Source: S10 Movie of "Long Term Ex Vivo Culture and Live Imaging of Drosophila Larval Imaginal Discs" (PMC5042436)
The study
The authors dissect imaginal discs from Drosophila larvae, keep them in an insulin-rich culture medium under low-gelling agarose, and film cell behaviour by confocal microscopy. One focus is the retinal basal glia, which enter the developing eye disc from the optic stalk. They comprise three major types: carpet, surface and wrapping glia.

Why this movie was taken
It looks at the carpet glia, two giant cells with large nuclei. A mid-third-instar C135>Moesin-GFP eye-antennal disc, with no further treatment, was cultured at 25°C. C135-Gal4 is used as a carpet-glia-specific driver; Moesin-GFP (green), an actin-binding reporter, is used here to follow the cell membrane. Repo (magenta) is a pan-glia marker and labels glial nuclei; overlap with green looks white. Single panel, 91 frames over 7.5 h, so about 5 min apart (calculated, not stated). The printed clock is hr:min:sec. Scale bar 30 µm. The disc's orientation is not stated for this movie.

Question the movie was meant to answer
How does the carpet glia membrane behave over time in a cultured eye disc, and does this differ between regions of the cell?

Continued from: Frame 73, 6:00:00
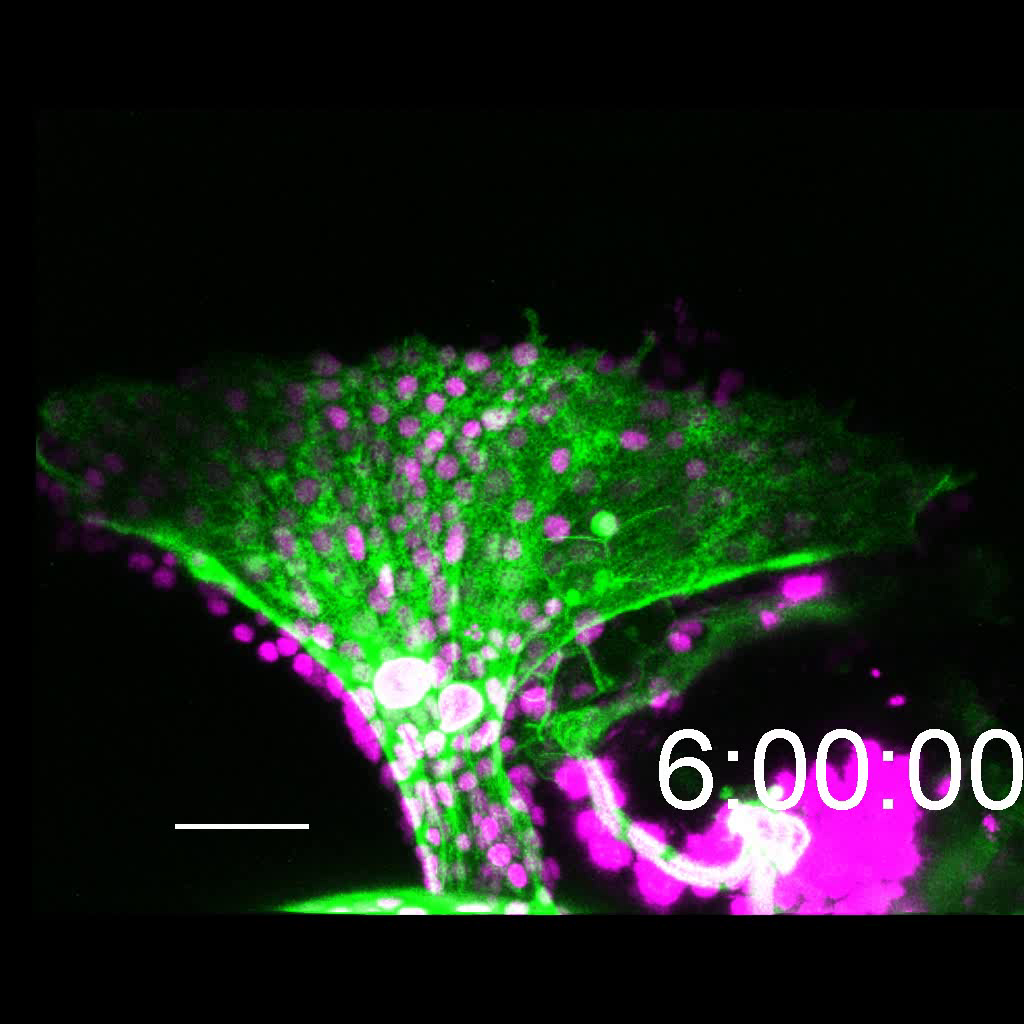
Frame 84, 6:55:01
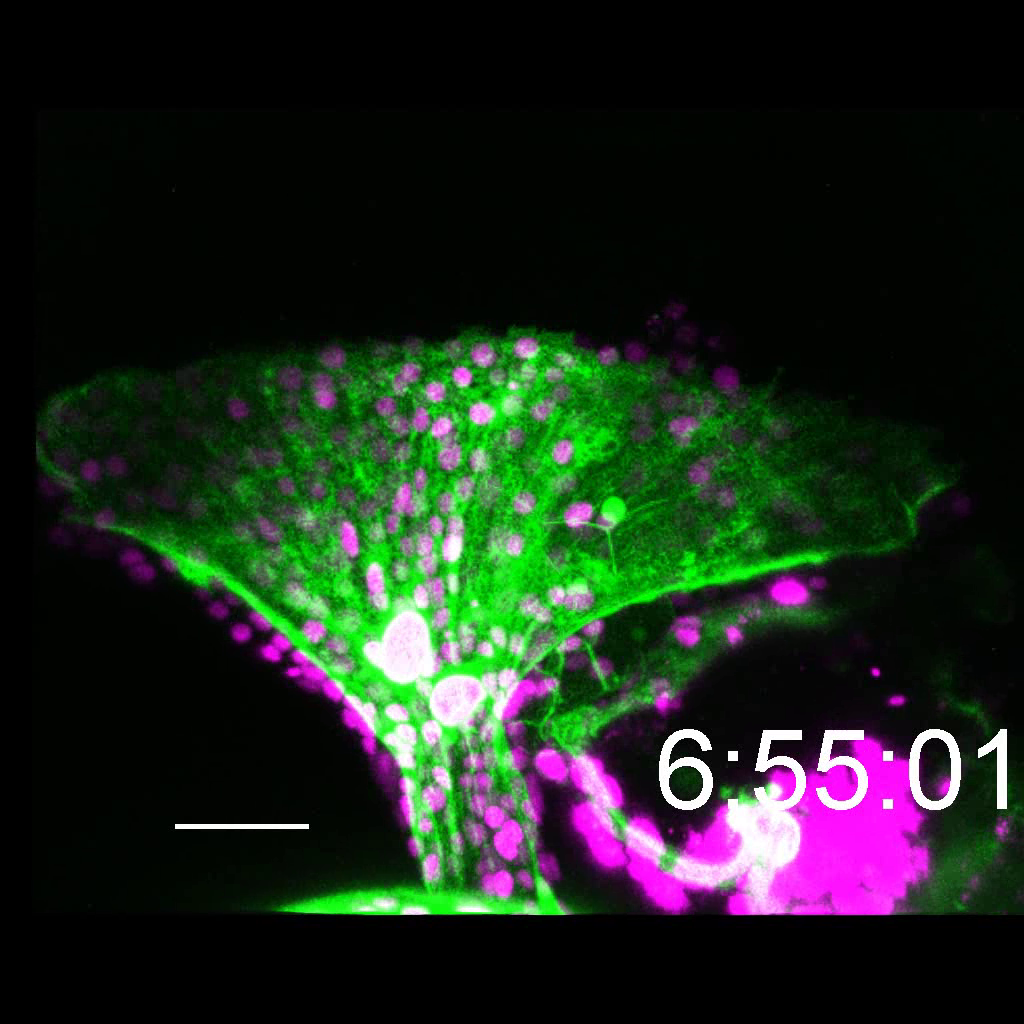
The carpet glia lose almost all their spikes yet keep advancing the front, now as a smoother edge, while one giant nucleus leaves the stalk mouth. The central margin moves forward about 2–4 µm and the leading glial nuclei 1–2 µm. The central process shrinks early; short spikes appear nearby but are mostly gone by 6:55. Visible long processes are therefore not needed for the sheet to gain ground, and broad lamella-like protrusion or forward flow with the glia may be enough.

The giant nucleus on the side opposite the flank band turns its long axis toward the front and travels about 8 µm outward at a fairly steady pace. Its partner shifts only 1–2 µm, ending the side-by-side pairing. Microtubule motors or actomyosin could provide the pull, and the stretched outline fits force along the stalk–front axis.

A thin, smooth Moesin-GFP edge linking the flank band to its outer corner, faint at 6:15, becomes distinct by about 6:35. Actin may be bundling along it, though overall signal also recovers and a fold entering focus could look similar. The opposite band slims again.

In the fan, one small glial nucleus moves about 7 µm outward by 6:20, retreats about 5 µm by 6:35, then partly recovers, further evidence of back-and-forth glial movement.

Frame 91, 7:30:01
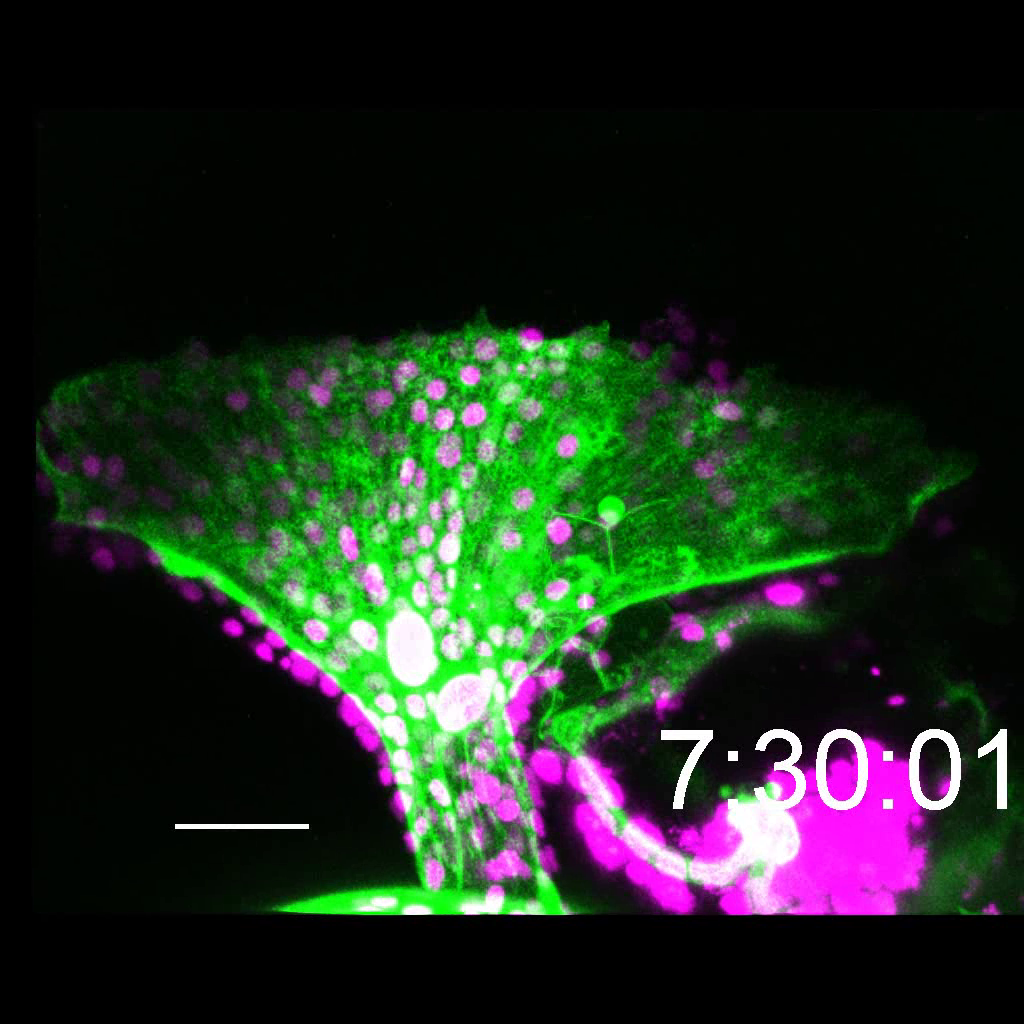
The carpet glia resume short probing at the front while their giant nuclei pause. A pointed process near the centre reaches about 5 µm around 7:05–7:10, then shrinks, and other short spikes are present by 7:30. The central edge and the leading glial nuclei gain about 2 µm. The flank-band corner extends its tip roughly 5 µm by 7:20.

The flank is smooth but not inert: a small irregular Moesin-GFP patch on the sheet just inside the flank band, barely visible at 6:55, is distinct by about 7:10 and persists, and another patch toward the stalk strengthens by 7:25. These may be actin-rich ruffles, although processes from an overlying cell could look similar. The opposite flank's band thickens again near its outer end, by more than the slight overall rise in signal.

Both giant nuclei shift only about 1–2 µm, so the earlier outward run has stopped. Across this movie, the front turns over repeatedly through protrusion and retraction while its edge steadily gains ground, whereas the flank borders mainly thicken and slim without front-like spikes.

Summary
Two giant carpet glia form a continuous sheet from the optic stalk across the eye disc. In other work, this sheet separates the apical axon layer from the basal glia and restrains glial migration [PMC7595039, PMC6449730]. In this movie, their front repeatedly extends and withdraws actin-rich processes: a dozen or more fingers, the longest 15–20 µm, in the first 50 minutes, mostly withdrawn by 1:40, a broader ragged margin at 4:30, and only a few short spikes after 6:55. Beneath this turnover the sheet advances. The leading Repo-positive nuclei end about 14–16 µm farther from the stalk, about 2 µm/h, and the continuous membrane edge gains roughly 12–23 µm across the front, filling in toward both outer corners, while the flank borders shift only about 3–5 µm. The flank borders stay mostly smooth while thickening and slimming.

The giant nuclei shuttle independently. One travels about 30 µm from the flank into the stalk mouth by 4:30 and stays there. The other moves back and forth but ends about 16 µm farther into the fan, including an outward run between 6:00 and 6:55. Actin turnover probably drives the front; the force moving the nuclei is untested.

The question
Yes, membrane behaviour differs by region. The front away from the stalk is protrusive: fingers at 0:00:00, a regrown central process at 1:40:00, a ragged margin at 4:30:00, an isolated process at 6:00:00 and short spikes at 7:30:01. These come and go while the edge advances slowly. The flank borders remain smooth, intense bands in the same frames, although their thickness changes and the outer corners extend. Because the stalk joins the posterior disc margin and carpet membrane grows anteriorly from it [PMC6449730], the front is very probably the anterior edge; which flank is dorsal is unknown. The movie answers the question clearly for this disc, but only partly in general: it shows one sample, and a photoconverted carpet cell in a companion movie has a more scalloped flank. Moesin-GFP also mixes membrane shape with actin content, overall signal dips and recovers between about 5:30 and 7:30, and overlapping cells could contribute signal, so mechanism remains unresolved.

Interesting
1. Nuclear position is not fixed within a carpet cell. The flank nucleus moves stalkward while the front advances, suggesting active positioning independent of migration. In the photoconversion movie of another disc, a carpet nucleus also moves some 25 µm, there from the stalk mouth into the fan, so large moves are not unique to this sample. The movement is clear; its cause is not. Label microtubules and myosin, then disrupt LINC-complex proteins or dynein specifically in carpet glia.

2. The sheet gains ground although individual protrusions are temporary, and it keeps advancing after 6:00 when few spikes remain. Around 3:00–3:35 the membrane catches up with two small glial nuclei that had been ahead of it. Carpet and small glia may advance together, or one may lead. The net gain is fairly certain; flattening or focus change could contribute. Track both with separate labels and a disc landmark, then block carpet actin assembly.

3. A rounded Moesin-GFP-positive cell is clear near the flank border by 2:40:00, moves about 16 µm frontward by 7:30:01, and later shows three thin processes, overlying or within the sheet. It could be a hemocyte, another C135-expressing cell or a stressed cell. Its presence is certain, its identity unknown. Stain for hemocyte, neuronal and death markers, and use optical sections to place it.

